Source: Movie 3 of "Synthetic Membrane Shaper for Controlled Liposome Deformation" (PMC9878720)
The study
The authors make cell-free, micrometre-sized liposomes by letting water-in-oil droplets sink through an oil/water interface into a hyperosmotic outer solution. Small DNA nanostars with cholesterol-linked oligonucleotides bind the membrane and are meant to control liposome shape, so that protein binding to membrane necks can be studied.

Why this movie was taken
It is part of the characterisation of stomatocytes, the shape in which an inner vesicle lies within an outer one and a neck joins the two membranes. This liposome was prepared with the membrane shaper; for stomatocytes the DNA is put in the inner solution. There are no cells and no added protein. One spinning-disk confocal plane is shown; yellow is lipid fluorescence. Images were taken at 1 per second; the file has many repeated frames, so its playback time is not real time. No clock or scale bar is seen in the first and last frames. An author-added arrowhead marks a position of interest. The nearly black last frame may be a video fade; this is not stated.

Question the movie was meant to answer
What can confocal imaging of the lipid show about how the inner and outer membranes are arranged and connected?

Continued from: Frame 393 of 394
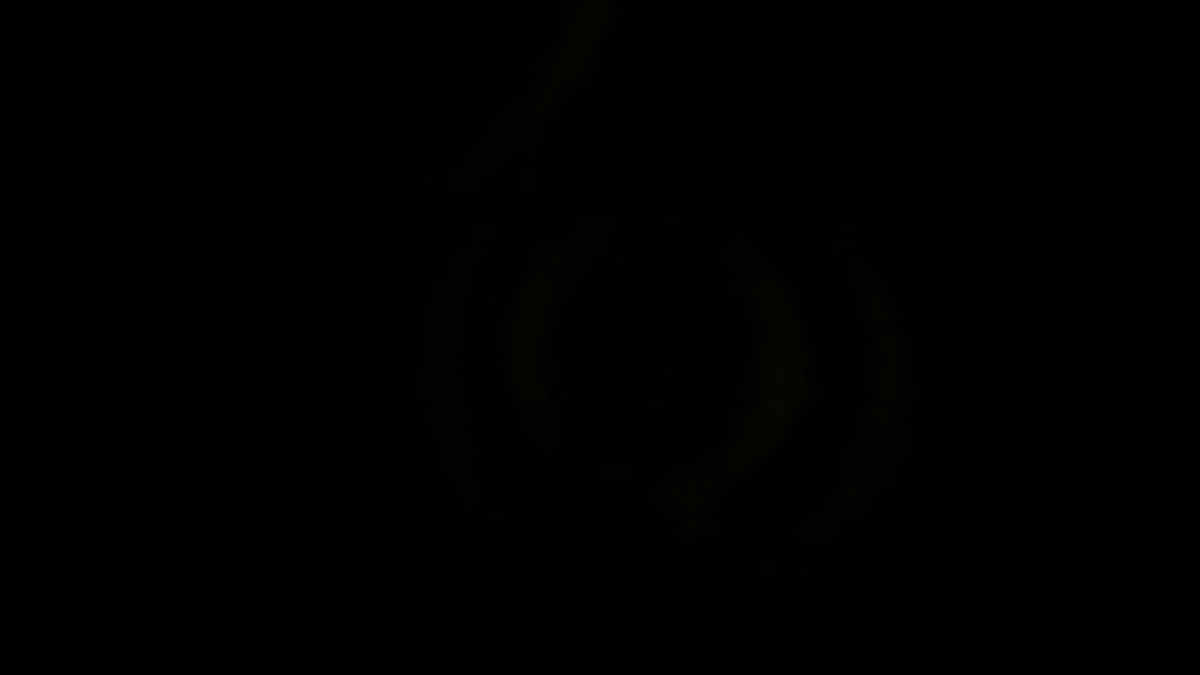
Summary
A stomatocyte is a single bilayer folded inward: the inner compartment holds outer solution and the lumen lies between the membranes. Water loss to the hyperosmotic outside leaves spare membrane for this fold, and lumen-side DNA nanostars probably help hold it. Each recorded image is repeated for three file frames, so at one image per second the movie spans about 130 s.

At frame 1 the liposome is already nested, with no neck in the plane, so the movie does not show how the shape forms. A lipid bridge appears by frame 50 and is continuous by frame 80. It turns along the rim until about 104–113, comes back by 128, swings out again to 143, and drifts back by 173. It becomes a thin strand at 179, is lost from about 185 to 215 (roughly 10 s), and returns at 218. After another loss (275–278) it is a robust two-lobed junction at 293–335. It is lost again at 365–368, returns faintly by 380–389, and is only haze at 392. The dimming from frame 366 is a video fade. Both vesicles keep their section size throughout (outer radius within about 1%, inner within about 3% of its mean), so the neck's movements are probably tilt, rotation or sliding in fluid membrane.

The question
Partly answered. Lipid imaging clearly shows an inner membrane lying off-centre within an outer one, separated by lumen (frame 1). It also shows a recurring bridge with flared feet on both membranes (173, 179, 299, 323), strong evidence for a lasting neck. Its disappearances (185–215, 275–278, 365–368) are probably focus loss, since it came back, usually in line with haze seen first. The steady section sizes favour turning or sliding over a large focus shift, but a break and refusion cannot be strictly excluded. A single plane of lipid signal does not show whether the neck's pore is open, how wide it is, or whether the two membranes are truly one bilayer. Without a DNA signal or control, the nanostars' role is untested too.

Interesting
1. The neck wanders and reverses along the rim over about 90° (50–143, 293–386). While in view it moves about 6° per second, where a free sphere drifting as this liposome does would turn only about 2° (my estimate). An outside strand on the outer membrane also changes its angle to the neck, from about 35° (101) to 80–100° (254–260). Both suggest sliding through fluid bilayer as well as rotation, but the strand may slide too, and flow or the neighbour could disturb the estimate. Fast z-stacks with a fixed mark on the outer membrane would separate these.

2. A bud on the inner membrane recurs away from the neck (65–95, 287–296, 359–365, 392), pointing into the lumen. Its separation from the neck varies between about 35° and 95°. It could be an aggregate, an outfold, or the foot of a second, out-of-focus neck. I am fairly sure it is separate from the neck, but unsure whether it is always the same structure. Z-stacks, plus imaging of labelled DNA, would help.

3. Lipid inside the inner compartment changes from spot to three-armed strand to wedge (62, 77, 254), often moving independently of the neck. Twice it runs to the bud (284, 359–362). It is probably a flexible tubule or aggregate, but its attachment is unproven. Super-resolution imaging could show its shape. Bleaching it and watching for recovery from the inner membrane would test for continuity.

